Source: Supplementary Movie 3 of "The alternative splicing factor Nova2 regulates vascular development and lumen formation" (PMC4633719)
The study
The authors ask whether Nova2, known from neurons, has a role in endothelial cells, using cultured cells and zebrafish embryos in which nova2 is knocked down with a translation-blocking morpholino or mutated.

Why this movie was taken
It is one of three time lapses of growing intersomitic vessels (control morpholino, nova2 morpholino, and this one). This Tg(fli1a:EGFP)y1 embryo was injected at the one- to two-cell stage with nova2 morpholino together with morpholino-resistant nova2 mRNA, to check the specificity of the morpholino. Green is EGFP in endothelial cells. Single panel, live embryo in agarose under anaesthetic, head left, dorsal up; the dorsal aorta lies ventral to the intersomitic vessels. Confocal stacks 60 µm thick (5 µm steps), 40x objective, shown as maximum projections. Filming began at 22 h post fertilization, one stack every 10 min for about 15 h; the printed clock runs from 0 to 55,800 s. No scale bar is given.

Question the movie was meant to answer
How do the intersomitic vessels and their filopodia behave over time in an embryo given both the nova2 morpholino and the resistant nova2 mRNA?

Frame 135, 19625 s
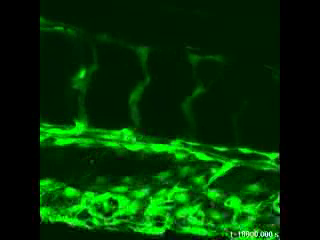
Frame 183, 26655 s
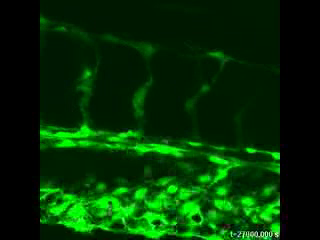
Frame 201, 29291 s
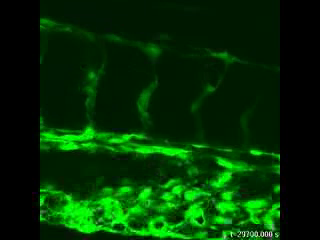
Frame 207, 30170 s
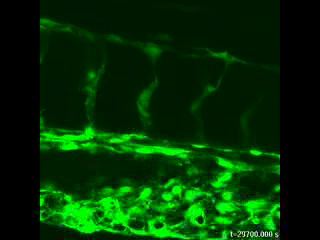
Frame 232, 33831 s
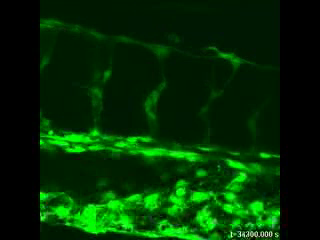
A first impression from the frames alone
One sprout builds a second oblique limb to the dorsal vessel and the resulting loop survives for hours, with the dominant limb switching back. Seen: a faint oblique process rises from the bend by about 18,000 s and closes a loop with the original shaft. It carries more EGFP from about 24,300 s to 33,000 s, then the original shaft is stronger again, and both are still traceable at 55,800 s. Known: redundant endothelial branches are normally pruned, often helped by flow differences. Inference: the pruning decision stalled or reversed, perhaps because neither limb was perfused or because cells moved between limbs. The cause and any link to Nova2 are open.

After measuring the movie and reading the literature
A redundant vessel loop persists in the rescue embryo
In one zebrafish embryo given both the nova2 morpholino and resistant nova2 mRNA, one vessel makes a second connection to the dorsal vessel and both limbs are still there about nine to ten hours later, whereas the one comparable branch in the control movie touched only briefly and withdrew.

The tests that would settle cause could not be run: there are no z-stacks, nuclear or junction markers, angiography or replicate embryos. One part of the finding came out against it: the original limb does not clearly regain dominance.

An intersomitic vessel normally climbs from the aorta, branches at the roof of the neural tube and joins its neighbours to form the dorsal vessel; spare processes are usually withdrawn. In one vessel of one rescue embryo a spare was kept. The third sprout first sends one upright shaft to the roof. By about 19,800 s a caudal process has grown from its mid-height bend and met the dorsal vessel; by contrast alone, closure is secure only from 24,300 s. From 24,300 to 33,300 s the new limb is brighter (18.6 against 4.0 grey levels, 10 of 10 time points), while the bright dorsal cell body slides towards the new junction. The limbs are then near level until 52,000 s, and the old shaft leads modestly in the last four time points. Both are resolved in every sampled frame to the end, 8.75-10 h, though the old shaft nears the noise floor at 29,700-36,000 s and a short break is possible. Endothelial cell bodies moving along a retained loop would explain the swing; that is inference.

The other movies give context, not proof. One control vessel grows a second oblique branch that touches for about two to four time points, thins and retracts; the touch may have been only filopodial. One morphant vessel sends up three limbs and keeps both loops from 40,500 s to the end. The tally is 3 of 3 loops kept in nova2-morpholino embryos against 0 of 1 in control, from three vessels in three embryos, and most vessels in those embryos show no loop. Incomplete rescue fits, since the authors report extra-branching in morphants and rescue in more than 60% of embryos, but chance variation is about as likely.

Retained loops are known. The nearest paper opened, PMC8977097, found loops within intersomitic vessels after flt1 and svep1 knockdown; embryos without heartbeat keep subintestinal loops. Missing flow could contribute here. What is left as new is the time course of one loop that the rescue legend omits. Whether Nova2 loss slows branch withdrawal needs loop lifetimes scored blind in control, morphant, rescue and mutant embryos. The printed clock steps 900 s, not the stated 10 min.

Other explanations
1. Ordinary variation, unrelated to Nova2. For: the control also forms a second branch; most vessels in the nova2-morpholino embryos lack loops. Against: the control branch does not last; published controls had no aISV loops under 2x tricaine (n=24). About 40%. 
2. Left and right vessels overlapping in the 60 um projection. Decisive test (z-stack) cannot be run. Against: visible growth from this sprout's bend and a shared stalk. About 7%. 
3. No flow, so nothing selects between limbs. For: flow-less silent heart morphants keep subintestinal loops; embryo under tricaine. Against as sole cause: the control, under the same stated mounting, lost its branch. Angiography cannot be run. About 30% as a contributor, alongside another reading. 
4. The injected nova2 mRNA drives branching. Against: the stronger example is in the morphant without mRNA. About 5%. 
5. Compression or focus artefact. Under 3% for the loop and the early swing (10 of 10 time points); likely enough for the small late differences between limbs and for the low upright signal at 29,700-36,000 s.

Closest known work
Nearest: PMC8977097 (passages read). Aberrant loops within ISVs in 18.5% of aISVs in flt1/svep1 double morphants, 3.6% flt1, 0.8% svep1; 2x-tricaine controls none; most lumenised. Same: redundant loop within an ISV after knockdown. Differs: other genes, scored as an endpoint at 48 hpf. It also reports from Nesmith 2017 (not opened) that Flt1-low sprouts retract new connections less. 
PMC4401649 (passages read): subintestinal loops are normally pruned by cell rearrangement; silent heart morphants keep them; some pruning steps take up to 12 h, so a 9-10 h loop is not in itself abnormal. 
PMC5929932 (passages read): hars mutants, ectopic dorsal ISV branching. PMC6499541 (passages read): plxnd1 nulls, overbranched, ectopically connected vessels. PMC11452176 (passages read): high glucose, ectopic connecting ISV sprouts. PMC3795766: abstract opening only. 
Left as new: only the time course of one such loop in a nova2 rescue embryo, from birth through a brightness swing to hours of persistence, and that the rescue legend omits it.

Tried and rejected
The finding's switch back: not supported. Fixed-row kymograph: rejected as a late measure because drift brings the rows across the bright dorsal cell body; replaced with landmark-following sampling. Second limb on the first rescue ISV: only a faint vertical haze and a small mid-shaft hole, unresolved. Spliced or repeated frames: 5 near-identical frame pairs, no scene jump before the black end frames. A centroid of the dorsal cell body was coded but not reported; the slide is a visual judgement.

